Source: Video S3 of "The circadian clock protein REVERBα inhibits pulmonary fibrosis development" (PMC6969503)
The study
The authors use mice given bleomycin into the airways, a model of lung fibrosis, to ask how the circadian clock behaves in fibrotic lung and which cell types matter. Living precision-cut lung slices are kept in culture and imaged.

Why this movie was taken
It is one of three slice recordings (wild type, Bmal1 deleted in club cells, Bmal1 deleted in the pericyte/fibroblast lineage). This one is Pdgfrb-Bmal1-/-; BMAL1 is an essential core clock component. The mouse carries mPER2::luc, so brightness (greyscale) reports the clock protein PER2 as emitted light. The slice was taken 14 days after bleomycin. Single panel, 2.5× objective, 30-min integration per image; printed clock runs from 0.0 to 69.0 h. No scale bar or region labels in the frames.

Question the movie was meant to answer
How does PER2 light vary over time across a bleomycin-treated slice when Bmal1 is deleted in this lineage, and do regions differ in strength or timing?

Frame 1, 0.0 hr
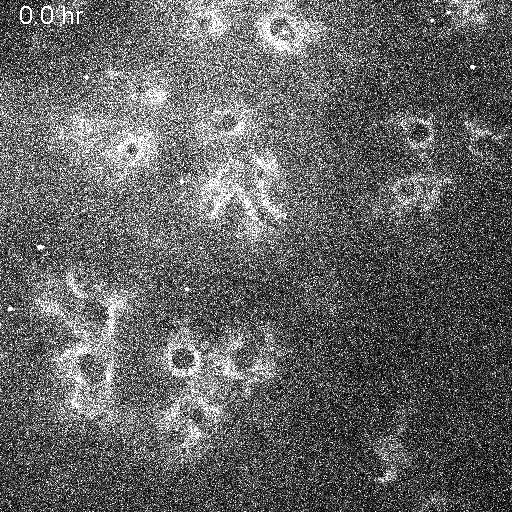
This living lung slice carries a clock in most of its cells: CLOCK–BMAL1 drives *Per2*, PER2 accumulates and represses that drive, then is degraded, giving a cycle of about 24 h. PER2::LUC light follows the protein, integrated over 30 min and summed over many cells. In other lung-slice work, club cells lining the bronchioles are strong, robust oscillators. Here those cells should keep BMAL1, while the Pdgfrb lineage (pericytes and fibroblasts, a source of the matrix-producing cells that expand after bleomycin) has lost it. The slice therefore asks which rhythms survive in airway and in injured parenchyma when mesenchymal clocks are broken.

At the start, PER2 is most abundant around tubes: closed rings with dark lumens and paired, branching walls are probably bronchioles cut across and lengthwise, although vessels cannot be excluded. A weaker, diffuse glow surrounds several rings and fills the parenchyma on one side of the slice, while the other side is nearly dark. That glow may come from alveolar or fibrotic tissue, with some scattered airway light; the dark side could hold less tissue, fewer viable cells or PER2 at its trough. One frame gives level, not phase, so rhythmicity remains untested.

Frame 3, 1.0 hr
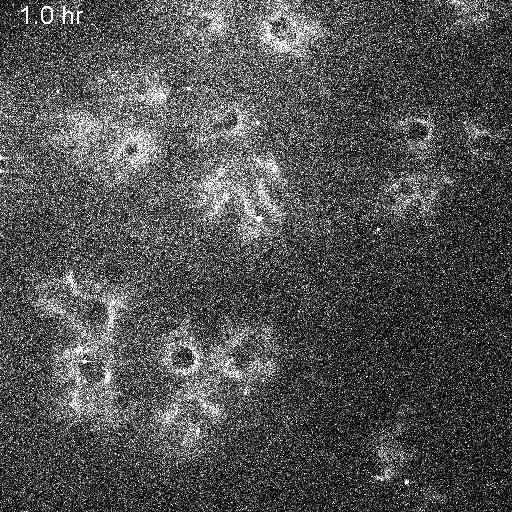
PER2 light is slightly lower across the slice after one hour. The bronchiole-like walls still give the strongest signal, with no ring lost and none newly lit. The diffuse glow between them drops more clearly, stepwise over both half-hour images, and some walls, such as the paired lengths beside the large lumens, also look fainter. If this is biological, cells are probably degrading PER2 faster than they replace it, as on the falling limb of a cycle. PER2 typically lasts for hours in other cells, so a modest loss in one hour is plausible.

The nearly dark side seems to dim too, so some of the early parenchymal glow may be afterglow from handling, or luciferin supply and the culture settling, rather than clock protein. That weakens my earlier reading of the glow as tissue PER2. The persistent peribronchiolar halos are better candidates for tissue signal. One hour cannot establish a rhythm or compare regional phases.

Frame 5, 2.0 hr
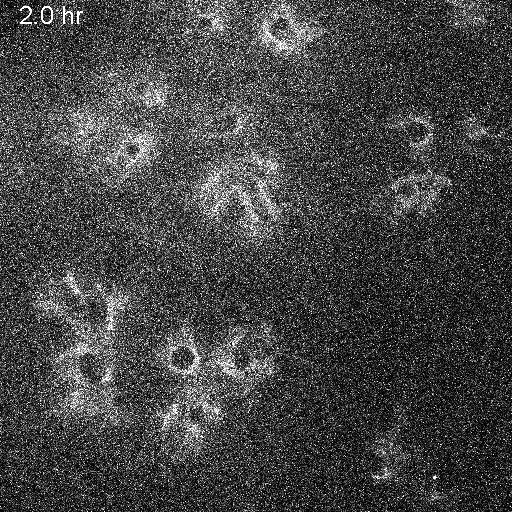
The slice loses more of a shared haze, while most airway walls keep what they add to it. Ring and branching-wall light falls by roughly a tenth from 1 to 2 h and the diffuse glow by nearly a fifth, but the excess of the larger rings and branching walls over the tissue beside them hardly changes. PER2 synthesis and breakdown may therefore be nearly balanced in those airway cells. The common loss fits settling of the culture or fading afterglow as well as it fits falling PER2 in parenchymal cells.

The tubes do not all behave alike. One small tube above the paired branching walls loses about a third of its excess over the surrounding tissue by 2 h, and its lumen becomes harder to see. The dim-side cluster, a ring and two loops, also loses part of its own signal although its loops look clearer on a darker background. These cells may be losing PER2 sooner, but a slight shift out of focus could do the same, and the interval is too brief to call phase differences.

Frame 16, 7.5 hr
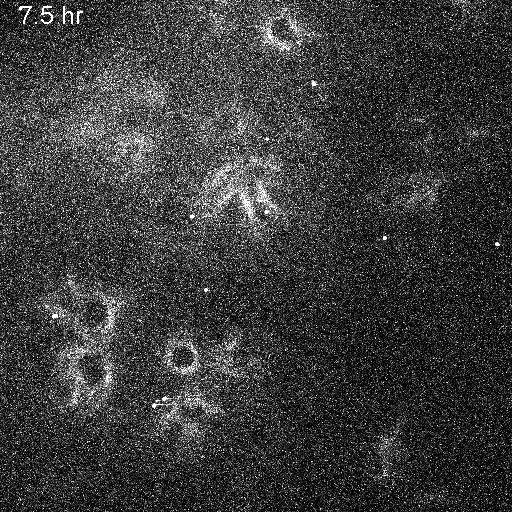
Airway PER2 crests and then declines, and not all tubes do so together. Once the early loss stops at about 2 to 3 h, the small round ring, the two adjoining large rings and the branching walls regain roughly 5 to 10% of their light and sharpen, reaching a crest at about 4.5 to 6 h. Synthesis therefore probably outpaced breakdown for a short time. By 7.5 h they are dimming, the lower rings by about 15% and the branching walls by less, as expected when repression of CLOCK–BMAL1 takes hold.

The ring and two-loop cluster on the dim side never join that crest. They lose light from the start, the ring about 40% between 2 and 7.5 h, and are barely traceable by then; the neighbour of the small round ring also falls steadily and breaks up. These tubes may lead in phase, or may have drifted out of focus.

Near the other side, small tubes lose their lumens but a broad glow remains, so blurring probably contributes there. The patch of glow therefore holds tubes as well as tissue. Its persistence argues against my afterglow explanation and for luciferase in living cells. A rebound is still needed to show rhythm.

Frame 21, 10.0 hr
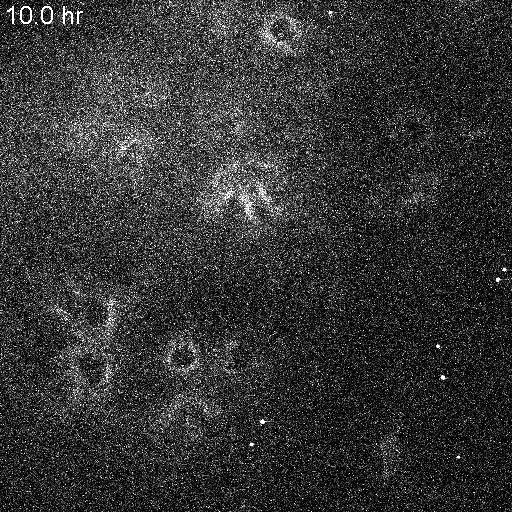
Airway PER2 keeps falling, gradually rather than in a step, so degradation probably still outpaces synthesis while CLOCK–BMAL1 is repressed. The decline is clearest in the group of bronchiole-like rings on the side away from the branching walls. The two adjoining large rings and the small round ring all lose about a quarter of their light from 7.5 to 10 h; the small ring stays sharp but dims throughout, and its neighbour is reduced to fragments. Their lumens stay in place, which favours less PER2 over lost tissue or a large focus shift.

The branching walls fade less, by about 14%, and are now the strongest structure; the diffuse glow beside them loses about a tenth. These cells may be later in phase or have a shallower cycle, although scattered light could prop up the glow.

On the dim side the cells are still losing PER2: the two loops fall by about a fifth and the ring by about a tenth, with its dark lumen faintly traceable. They may be approaching a trough, which would fit their earlier fall, but only a rebound would show that.

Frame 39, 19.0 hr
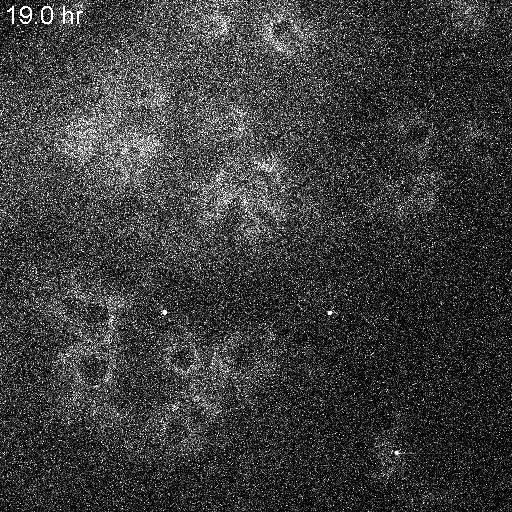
PER2 has turned from decline to accumulation, giving the first rebound in this slice. The lower bronchiole-like rings are faintest at about 13.5 to 14 h, then regain light slowly, visibly from 16 h, with their lumens still in place; by 19 h they are up by a third or more. Repression of CLOCK–BMAL1 has probably eased, letting new *Per2* transcription and translation outpace breakdown. One trough fits a circadian cycle, but a second is needed.

The regions do not recover identically. The diffuse patch beside the branching walls reaches its minimum at about 12 h, is gaining by 14.5 h while the lower rings are near theirs, and ends above its 10 h level. Its cells may lead in phase. Small tubes were visible inside it earlier, so airway cells, alveolar cells that keep BMAL1, or mesenchymal cells that escaped deletion could contribute. The branching walls return as a broader, less crisp glow, through surrounding tissue or slight defocus.

The dim-side cluster falls about another tenth to its minimum near 13 h, is brightening by 15 to 16 h, and by 19 h has gained about a third, in step with the rings. It was approaching its trough at 10 h, but any lead is no more than about an hour.

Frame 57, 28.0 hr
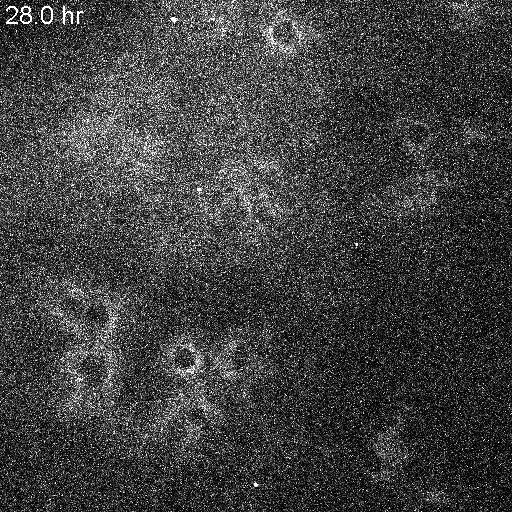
The airway cells complete their rise in PER2, hold a broad maximum and begin to fall, so the slice has now passed through a trough and a second high phase. The lower bronchiole-like rings crest at about 24 to 24.5 h, roughly 10 h after their minimum, then soften by 28 h, while the small round ring stays well defined. Accumulated PER2 is probably again repressing CLOCK–BMAL1. A cycle near 24 h fits, and airway rhythm evidently survives in this slice despite deletion in the Pdgfrb lineage, presumably because epithelial cells keep BMAL1.

The diffuse patch beside the branching walls crests earlier, at about 22 to 23.5 h, and by 28 h is dimmer than at 19 h, whereas the lower rings are brighter than they were then. Having both risen and fallen first, its cells probably lead, but by one to two hours rather than more; a falling baseline would exaggerate the early crest. The branching walls crest at about 24 h, close to the rings, with a smaller rise.

The dim-side cluster peaks with the lower rings. It gains about 70% over its trough, as much in proportion as the two large rings, so its cells give little light but cycle strongly.

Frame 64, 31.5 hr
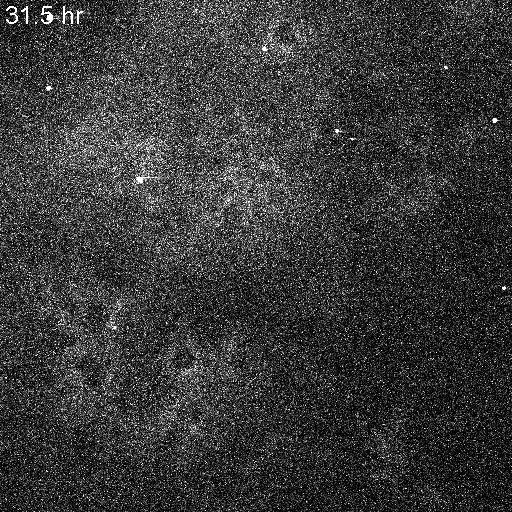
Airway cells are on the second falling limb of their PER2 cycle, with degradation probably outrunning synthesis again while CLOCK–BMAL1 is repressed. The loss is continuous from 28 to 31.5 h: the two adjoining large rings fade by about a fifth and the small round ring by almost a third, keeping a sharp wall to about 29 to 30 h before weakening to a partial arc. Lumens are still traceable, favouring less PER2 over lost tissue. That ring was half-way down its first fall at about 9 to 9.5 h and is half-way down this one at about 30 h, so the fall recurs after roughly 21 h. This supports a circadian rhythm, although the early settling of the culture makes the first fall a poor time mark. The uppermost ring also breaks up.

The diffuse patch and the tissue around the branching walls lose only about a tenth and outshine the lower rings. Having crested earlier, the patch may be nearing a shallower trough; scattered light could also flatten its decline. An earlier rebound would support its lead.

The dim-side cluster falls alongside the lower rings and in nearly the same proportion, its ring almost lost by 31.5 h. That is the same rhythm seen at a lower light level.

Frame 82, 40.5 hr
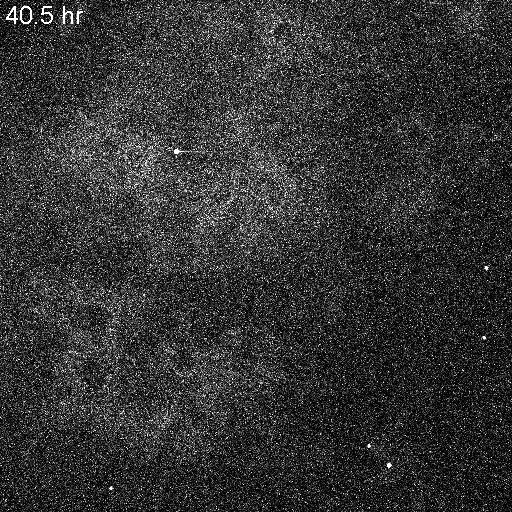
Airway cells pass through a second PER2 trough and start a third rise, giving the second minimum that a circadian reading required. The bronchiole-like rings on the side away from the branching walls keep fading to about 36 to 37 h, when their walls nearly merge with the background, then slowly regain a broad glow around dark lumens by 39 to 40.5 h, when they are up by roughly a tenth. The first trough was at 13.5 to 14 h, so the spacing is about 23 h, a circadian interval. Repression of CLOCK–BMAL1 has probably eased again. The recovered walls are less crisp, so cells may be drifting out of phase with one another, or the tissue may be slightly out of focus.

The diffuse patch falls a little further, then stays level from about 36 h with no rise of its own, and the branching-wall region hardly dips; both remain brightest throughout. The patch's expected early rebound is therefore not visible, either because its rhythm has become very shallow or because a slow loss of light hides it. The dim-side cluster reaches its minimum with the rings at about 36.5 h and has regained roughly a tenth by 40.5 h, so its faint cells still follow the same cycle.

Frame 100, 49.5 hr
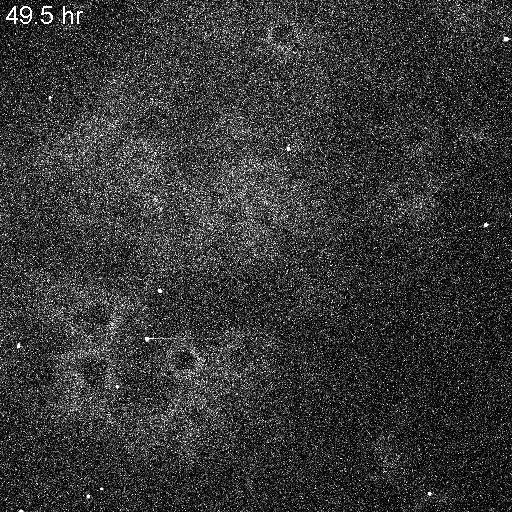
The airway cells complete another rise in PER2 and reach their third high phase, so the rhythm has now persisted through two full cycles. The bronchiole-like rings on the side away from the branching walls strengthen through 42 h and crest at about 46 to 47.5 h, roughly 23 h after their last maximum. The rise is about 30 to 45% above the second trough, about half the proportion of the first rebound, so the rhythm is damping. The small round ring regains a sharp wall by 45 h and keeps it at 49.5 h, and the uppermost ring is also clear again. That argues against complete loss of synchrony in these walls, which I suggested at 40.5 h.

The diffuse patch beside the branching walls stays almost level to about 45 h and is fading by 48 to 49.5 h, while the small ring holds. Allowing for the slow loss of light, this again fits an earlier phase, by about an hour, but the swing is only a few per cent. The dim-side cluster rises with the rings, by about a quarter over its trough, and crests at about 46 h; in proportion its cells cycle nearly as strongly as the two large rings, at a lower light level.

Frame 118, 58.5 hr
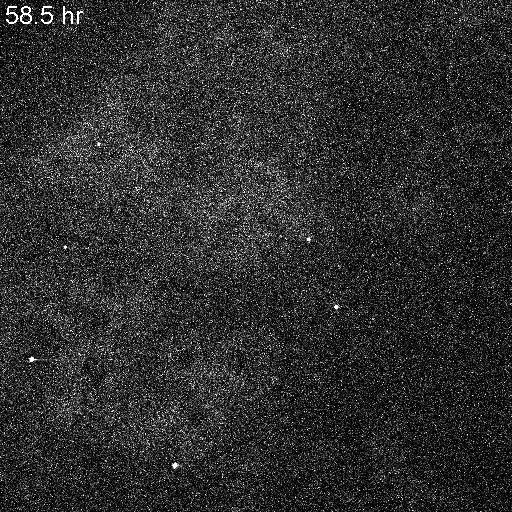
Airway cells run down the third falling limb of their PER2 cycle and approach a third trough, probably because CLOCK–BMAL1 is repressed again and breakdown outpaces synthesis. The small round ring keeps its wall to about 54 h, weakens by 55.5 h and is nearly lost by 57 h. The uppermost ring disappears over the same period. The two adjoining large rings lose about a quarter of their light more gradually, with traces of their lumens left at 58.5 h. The small ring is half-way down this fall at about 54 h, against about 9 to 9.5 h and 30 h before, so its falls recur after roughly 21 and then 23 to 24 h. No rebound is visible yet, so the trough cannot be timed.

The diffuse patch dims by about 14% and the branching-wall region by about a fifth; both remain brightest. Neither shows an early rise, so part of this loss may be a slow decline in light output rather than a clock phase, and the interval adds nothing to the patch's suspected lead. The dim-side cluster fades with the airways and in similar proportion, its patch barely visible by 58.5 h.

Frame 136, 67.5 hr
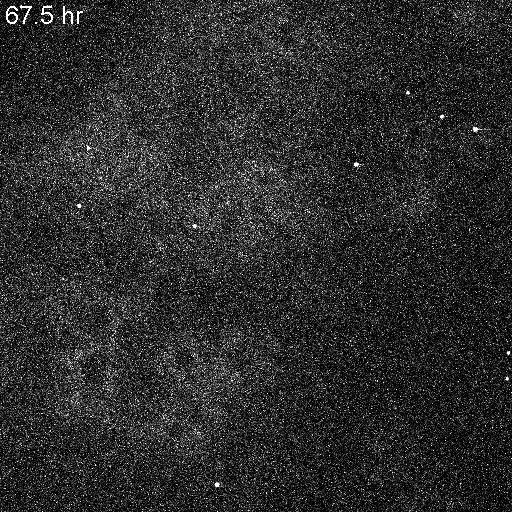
Airway cells pass their third PER2 trough and begin a weak fourth rise, presumably as repression of CLOCK–BMAL1 lifts again and synthesis overtakes breakdown. The bronchiole-like rings are at a flat minimum at about 60 to 62 h, then slowly regain signal. Their dark lumens stand out better from about 63 to 64.5 h, and by 67.5 h broken walls surround them again. The gain is about a tenth in the small round ring and less in the others, one of the large rings scarcely rising. This trough comes roughly 23 to 25 h after the last, in line with the earlier spacing of about 23 h.

The recovering walls are less sharp than at 45 h. They may not yet have peaked, but damping, falling luciferin or slight defocus are also possible.

The dim-side patch becomes slightly clearer from about 63 h, a gain of only a few per cent that is in step with the rings. The diffuse patch and branching-wall region show no rise and lose a little more light. Any rhythm left there is below what this recording can show, so their phase cannot be judged in this cycle.

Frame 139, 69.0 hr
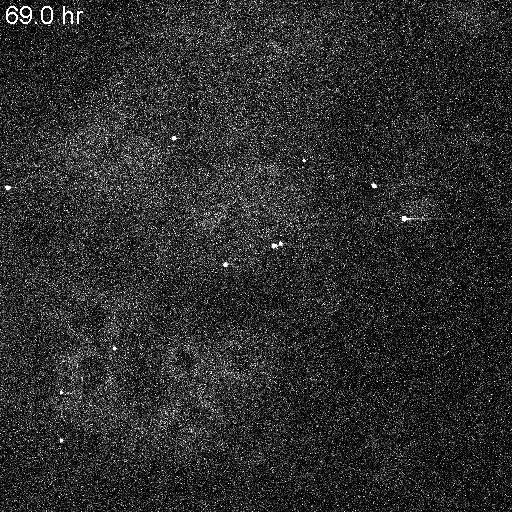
Airway cells are still on their weak fourth PER2 rise, or close to its top, when the recording ends. The bronchiole-like rings change little from 67.5 to 69 h, with dark lumens and, at 68.5 h, a stronger stretch of wall beside one large ring. The differences between these last images are within the noise, some rings a little lower and others a little higher, and nothing marks a new fall. Earlier maxima at about 24 to 24.5 h and 46 to 47.5 h predict a peak at about 70 h. If so, the walls will be much weaker than last time, through damping, less luciferin or slight defocus.

The diffuse patch and branching-wall region stay level, leaving their phase unresolved in this cycle. The dim-side patch persists.

Overall, near-circadian airway cycling continues for almost three days despite *Bmal1* loss in the Pdgfrb lineage, in bright and dim tubes alike. Whether that loss, bleomycin injury or scattered light explains the shallower rhythm of the diffuse region cannot be told from this slice alone.

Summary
In most lung cells CLOCK–BMAL1 drives *Per2*; PER2 accumulates, represses that drive and is degraded, so PER2::LUC light should rise and fall about daily. Here the Pdgfrb lineage lacks BMAL1, while airway epithelium should keep it. PER2 is strongest in rings and branching walls that are probably bronchioles. After a loss of light shared by the whole slice in the first 2 to 3 h, most of these walls crest at about 4.5 to 6 h. The lower rings reach troughs at about 13.5 to 14, 36 to 37 and 60 to 62 h, with crests at 24 to 24.5 and 46 to 47.5 h and a weak fourth rise to the end. The period is about 23 h. The swings damp: the rings rise by about 70 to 100%, then 30 to 45%, then a tenth or less. The dim-side cluster gives little light but cycles in step with the rings and in similar proportion. The diffuse patch beside the branching walls, which contains small tubes as well as tissue, rises by nearly 40% in the first cycle and then almost stops. Walls also blur over the days, through damping, cells losing synchrony, falling luciferin or defocus.

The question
The movie answers this largely. PER2 light is rhythmic across the slice, in bright and dim tubes, and regions differ more in strength than in timing. The rings and dim-side tubes swing most; the branching walls and patch swing least. Timing differs by about 1.5 h at most: once the slow loss of light is allowed for, the patch and the small tube above the branching walls run about 1 to 1.5 h ahead of the large rings, and the dim-side ring and loops about half an hour. The patch's second swing is so small that its lead there is weak evidence. In the study's wild-type slice, airways and dense tissue also cycle and also damp strongly, so damping is not special to this genotype. In its slice lacking *Bmal1* in club cells, the airway walls brighten over the first day but show no clear second cycle, while nearby tissue cycles; that fits airway rhythm depending on epithelial BMAL1. These are single slices, and no fibrotic region is labelled, so the effect of the Pdgfrb-lineage deletion cannot be measured here.

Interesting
1. The diffuse patch leads the large rings by about 1 to 1.5 h. Its cells, which may include small airways, could have a different phase or receive different cues. Confidence is moderate for the first cycle and low after it. Fitting phase by region across many slices, with cell markers stained afterwards, would test it.

2. Neighbouring bronchioles differ. The small round ring has the largest swing and keeps a sharp wall at 28 and 49.5 h, while the tube beside it runs a little under an hour earlier and is more diffuse. This could reflect more club cells, tighter synchrony or less injury, but cut angle and focus could also explain the sharpness. Confidence in the difference is moderate, in its cause low. Single-cell imaging and club-cell staining would help.

3. The branching walls lose their crispness while the glow around them recovers: they are sharp at 7.5 h, but at the 24 h crest the region brightens without its walls standing out more. Epithelial cells there may lose synchrony, PER2 or viability. I am confident of the change, not its cause. Refocusing, fresh luciferin, a resynchronising dexamethasone pulse (which resets PER2::LUC in bronchioles and parenchyma of wild-type slices [PMC6355062]) and viability staining could separate these.

